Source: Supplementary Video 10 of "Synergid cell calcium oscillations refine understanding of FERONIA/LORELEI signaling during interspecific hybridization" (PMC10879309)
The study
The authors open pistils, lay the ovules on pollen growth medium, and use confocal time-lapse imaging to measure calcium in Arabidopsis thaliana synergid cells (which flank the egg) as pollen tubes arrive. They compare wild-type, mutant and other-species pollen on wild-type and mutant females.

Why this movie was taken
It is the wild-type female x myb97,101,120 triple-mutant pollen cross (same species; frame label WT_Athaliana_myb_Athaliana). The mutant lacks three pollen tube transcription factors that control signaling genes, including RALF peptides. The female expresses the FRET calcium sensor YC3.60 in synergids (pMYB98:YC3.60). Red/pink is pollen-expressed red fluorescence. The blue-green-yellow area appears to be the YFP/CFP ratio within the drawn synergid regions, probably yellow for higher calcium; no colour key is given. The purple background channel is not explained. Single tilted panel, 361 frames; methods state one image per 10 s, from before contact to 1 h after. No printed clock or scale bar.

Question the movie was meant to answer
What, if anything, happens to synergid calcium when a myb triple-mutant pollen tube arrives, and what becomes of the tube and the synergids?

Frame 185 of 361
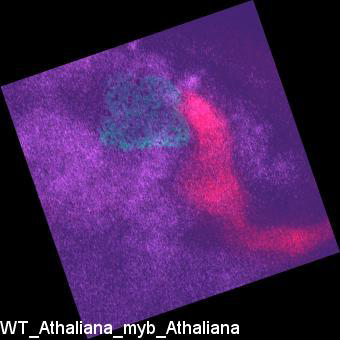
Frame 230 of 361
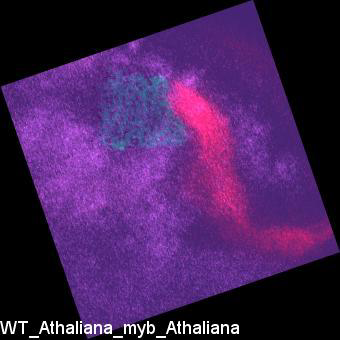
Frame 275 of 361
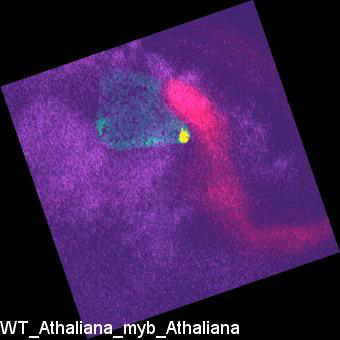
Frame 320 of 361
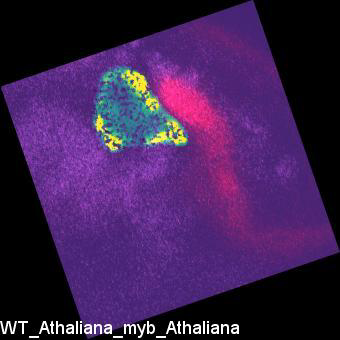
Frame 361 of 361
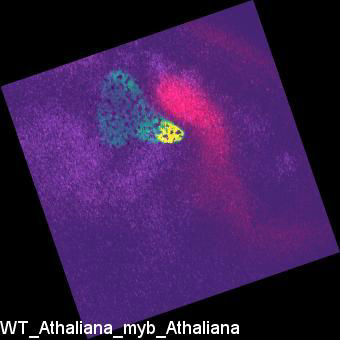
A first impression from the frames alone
Two synergid domains fire separately and swap the lead. Seen: the corner is high alone at frame 275 and again at 361. At 299 the border by the tip and the border away from it are very high, while the corner is only slightly raised. At 247, 278, 319 and 350 both parts are high together. One cell with a single well-mixed calcium pool would not give this alternation. Inference: these may be the two synergids, each with its own oscillator and sometimes coupled, or the micropylar and distal parts of one cell. If they are two cells, a myb tube engages both.

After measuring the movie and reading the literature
Two helper cells beside the egg pulse separately
In one ovule met by a mutant pollen tube, two parts of the calcium-reporting tissue beside the egg, probably the two synergid cells, pulse sometimes together and sometimes alone, and the authors already plot these as two traces.

The tests that would identify the cells, a membrane marker, a z-stack and faster sampling, cannot be run on this movie. What follows rests on one ovule.

When a pollen tube reaches an Arabidopsis ovule it meets two synergid cells, whose calcium begins to pulse. The first reader saw that, with a myb triple-mutant tube, the tapered corner of the sensor region and the border near the tube tip did not always pulse together.

That is there. In frames 241-361, factorisation without drawn regions gave an upper and a lower domain, and halves either side of a horizontal cut correlated at 0.51, against 0.92-0.94 for near-perpendicular cuts. The corner belongs to the lower domain: it follows lower-left tissue far from the tube (r=0.79), less so the upper patches (0.41-0.50). Solo firing is a minority: 3 of 8 upper and 2 of 7 lower peaks in those frames, and 2 of 10 events by a stricter test. Frames 297-299 (upper) and 329 (lower) are the clear cases; 303 is not clean, because the upper domain is still high.

The two domains are probably the two synergids. The authors outline left and right synergids, and their Fig. 4A plots two traces that match mine by eye, including blue at 49.3 then red at 50.2 minutes and red alone near 54.5. The figure very likely shows this recording. Some relative heights differ, near 46 and 56 minutes, and the figure was not digitised. Against a clean border, the strip of the upper domain beside the tube lights in lower-led events, which overlap in depth or one continuous cell could also give.

Separate firing is not independence. Over frames 96-361 the correlation of 0.51 exceeds every circular shift, and 14 of 19 lower peaks coincide with an upper one against 7.4 expected; in frames 96-240 the strict test had only two lower peaks and was uninformative. Coupling and a shared drive from one tube cannot be told apart. No fixed leader or lag was found.

Elsewhere, 2 of 3 wild-type-female movies show a split into halves: A. lyrata pollen (0.32, one half dominant in 5 of 42 events) and, weakly, wild-type pollen (0.69, 3 of 43). O. pumila does not. So nothing here is shown to be special to myb pollen.

A review says receptive and persistent synergids have distinct oscillation patterns. Denninger 2014 could not be opened and Ngo 2014 was not found.

Verdict: a real observation, already plotted by the authors. All that is left is a lag and coincidence measure on one ovule.

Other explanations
1. Micropylar and distal parts of one cell, the other out of plane: about 10%. For: single plane, 10 s sampling, signal sometimes runs along the tube face (302-303, 318-319). Against: both domains have near-tube and far parts, and the authors treat two regions as two cells.
2. Optical overlap of the synergids, so domains are mixtures: about 7% as main explanation, and a likely contributor to the shared strip and small co-signals. The paper says 7 of 10 wild-type crosses were overlaid.
3. Artefact (red subtraction, focus, rim, clipping): about 3%. For: processing subtracts pollen fluorescence; clipping and bright rims exist. Against: far patches fire with their own domain (303: lower-left 188 vs upper-left 89; 337: 80 vs 187). Focus was not tested.
4. Common drive versus cell-to-cell coupling: not separable here.

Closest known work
Nearest opened: PMC10879309 (source), same cross and very likely the same recording, two traces plotted. Left over as new: only a lag/coincidence measure on one ovule.
PMC11593715 (review, opened): receptive and persistent synergids 'display distinct Ca2+ oscillation patterns'; same general point, no myb pollen; its cited sources were not read.
PMC4143946 (Denninger 2014): could not be opened. Ngo 2014: not found in searches. The source cites both for synergid oscillations; content not read.
PMC4412406, PMC7059789 (opened): nothing on this in the passages found. PMC11828830 (opened): passages found do not settle synergid-synergid connections.

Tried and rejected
Corner as its own compartment: rejected (r=0.79 with the lower-left far patch). Tube-edge artefact: disfavoured. Full independence: disfavoured, with mixed strength: zero-lag r=0.51 over 96-361 beats all circular shifts; 14 of 19 lower peaks coincide vs 7.4 expected at the loose threshold, 6 of 9 vs 2.3 at the strict one (p=0.007); late only, 5 of 7 vs 2.2 (p=0.03); but frames 96-240 strict, 1 of 2 (p=0.36), is uninformative. Fixed lag: not seen, lags vary in sign. Myb-specific: not supported, A. lyrata shows a lower worst-cut r; that r is depressed by a long plateau in one half and its frames carry a bright-field overlay, and by solo-event share it is lower (5 of 42 vs 4 of 17), so no ranking is claimed.

